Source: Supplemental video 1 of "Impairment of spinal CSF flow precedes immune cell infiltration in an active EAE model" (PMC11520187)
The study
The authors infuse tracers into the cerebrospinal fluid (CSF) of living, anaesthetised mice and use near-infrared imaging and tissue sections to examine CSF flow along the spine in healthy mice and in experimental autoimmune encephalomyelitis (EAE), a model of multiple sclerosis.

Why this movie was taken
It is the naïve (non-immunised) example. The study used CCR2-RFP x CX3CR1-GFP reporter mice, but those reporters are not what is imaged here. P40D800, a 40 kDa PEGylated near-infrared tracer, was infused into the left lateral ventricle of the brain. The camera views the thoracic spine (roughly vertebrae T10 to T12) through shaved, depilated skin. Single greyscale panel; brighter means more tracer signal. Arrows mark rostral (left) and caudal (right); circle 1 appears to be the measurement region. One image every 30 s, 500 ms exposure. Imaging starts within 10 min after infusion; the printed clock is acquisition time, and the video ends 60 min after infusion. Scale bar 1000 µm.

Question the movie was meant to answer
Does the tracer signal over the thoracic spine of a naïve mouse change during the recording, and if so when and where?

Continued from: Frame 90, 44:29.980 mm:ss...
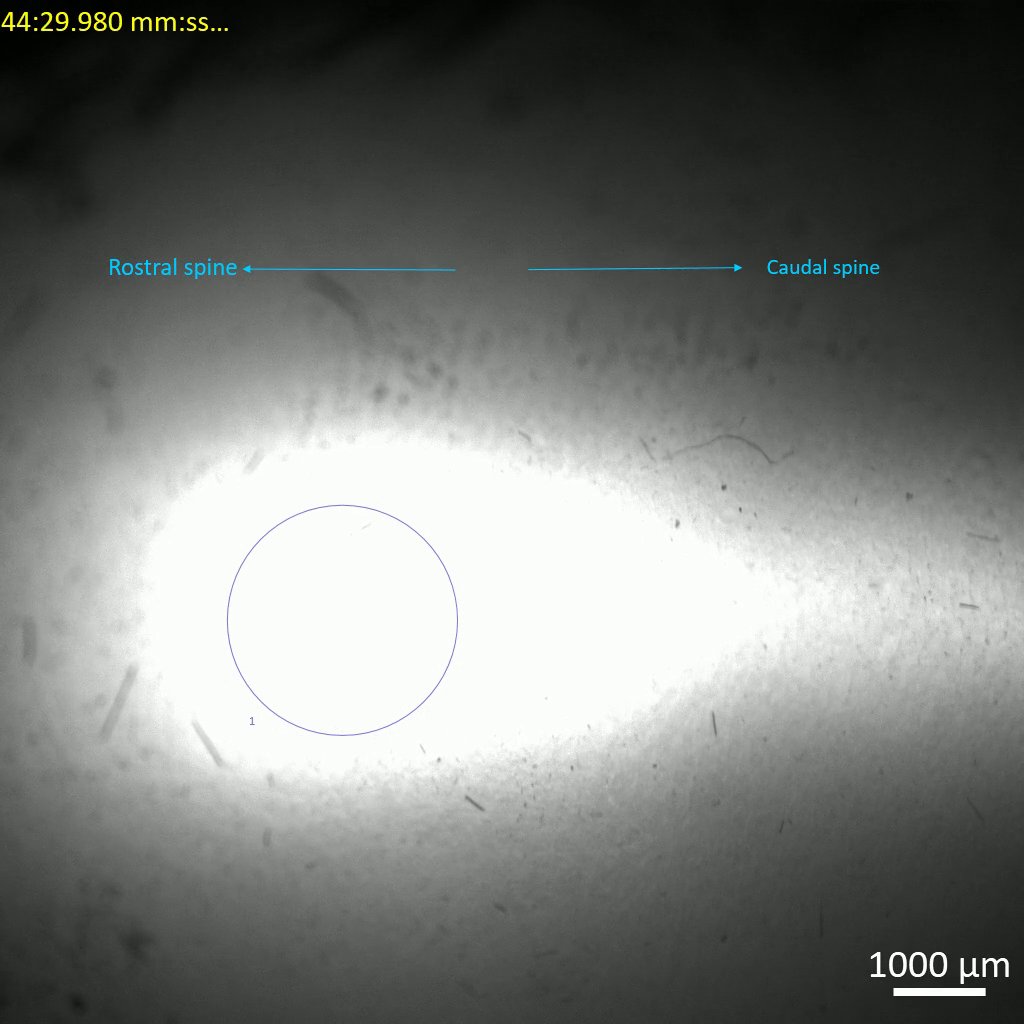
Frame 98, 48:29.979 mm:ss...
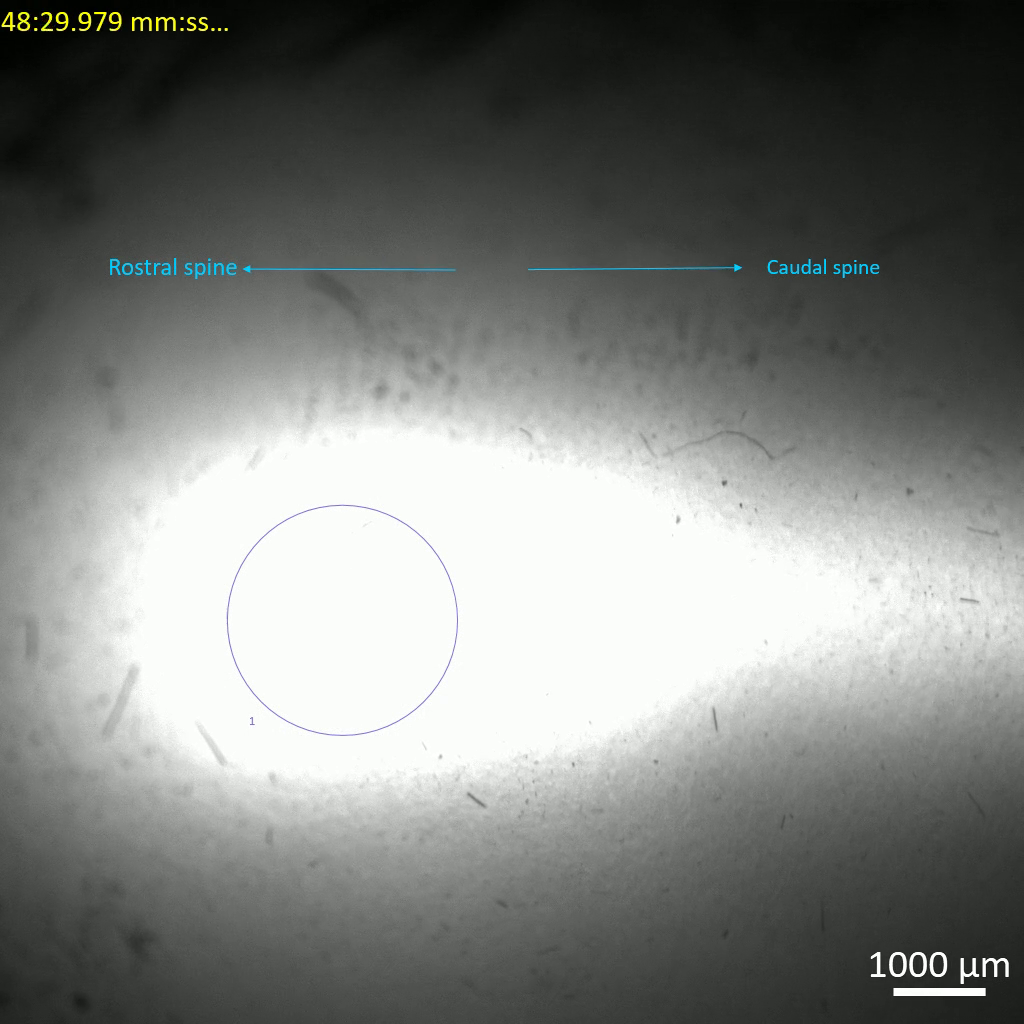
P40D800 is still accumulating along the lower thoracic CSF space, with no washout even at 48.5 minutes on the clock, about 60 minutes after infusion. The caudal edge of the field brightens steadily by about 11% over these four minutes and the rostral edge by about 7%, and the display-white contour extends caudally by about 0.8 mm. That contour matches the average pace of the previous interval, while the brightness of the edges rises slightly more slowly, so net accumulation is well below its steepest phase but has not stopped. Cranial CSF is probably still supplying tracer slightly faster than caudal transport and local drainage remove it.

The rostral edge of the white zone moves out by only about 0.2 mm. The hair shadow inside circle 1 is almost gone, too faint now to follow further change there. Tissue far to either side remains much darker than the axis, which continues to favour tracer concentrated along the spine. In this naïve mouse, then, thoracic signal begins low, rises after a delay from rostral to caudal and has not visibly peaked; the exit route from the canal remains unresolved.

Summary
The choroid plexus secretes CSF into the ventricles, and other work shows that part of it moves down the spine (PMC8855808, PMC8004496), with breathing a stronger driver than heartbeat in rats (PMC8822685). P40D800 should stay mostly with this fluid. At clock zero, the T10 to T12 region shows only a faint baseline glow. After about two flat minutes a small local rise begins, and it is unmistakable from about 10 minutes, strongest in the rostral half of circle 1. Accumulation speeds up between 15 and 18.5 minutes, stalls in and caudal to circle 1 until 21.5, then climbs steeply. The rostral side gains most at first; after about 26 minutes the caudal side catches up, and its edge overtakes the rostral edge at about 36. The rise slows after about 40 minutes, but no washout appears by 48.5. Delivery therefore exceeds local clearance for most of the recording. More concentrated CSF probably arrives from upstream, with pulsatile mixing plus slow net caudal movement spreading it. The movie shows no exit route.

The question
Yes: after a delay, thoracic tracer signal rises greatly and almost continuously in this naïve mouse. It is at baseline at 0, about 1.7 times higher in circle 1 at 6:29, clear at 12:59, strong at 25:59 and still increasing modestly at 48:29. The rise leads rostrally and in circle 1, and the caudal spinal axis follows, while tissue far to either side stays much dimmer. The companion movie of one EAE mouse stays flat for about 25 minutes, then brightens only faintly and across the whole field, so drift in the setup does not easily explain the strong axial rise here. The movie answers whether, when and where the signal changes clearly in qualitative terms. It answers only partly on amount and mechanism, because display saturation hides late changes in circle 1 and scattering blurs depth. Time after infusion is also approximate: a 48.5-minute recording ending at 60 minutes implies a start near 11 minutes, slightly later than the stated 10. It is one animal.

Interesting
First, accumulation stalls at about 18.5 to 21.5 minutes in circle 1 and caudally, where the signal dips by up to a tenth, while tissue just rostral and to either side keeps rising. Breathing, anaesthetic depth or a slight change of posture might cause it. I am fairly confident of the stall but unsure whether it is in the CSF. Raw intensities recorded with respiration, ECG and a stable reference dye would test this.

Second, the gradient reverses: the rostral edge gains fourfold while the caudal edge doubles early on, and later the caudal edge doubles while the rostral edge gains about a third to a half. The brightest point also drifts about half a millimetre caudally within circle 1 before it saturates. A fixed light pattern or thin spot explains neither change, although it may set where the glow is brightest. I am confident of the order of filling. Raw, unsaturated profiles along the spine, checked against sections of the same vertebrae, would give a transport rate.

Third, no sharp front passes although the caudal edge lags by several minutes, which suggests dispersive mixing with slow net flow more than plug flow. My confidence is moderate, since scattering could blur a front. Imaging at several spinal levels, with tracers of different sizes, could test it.

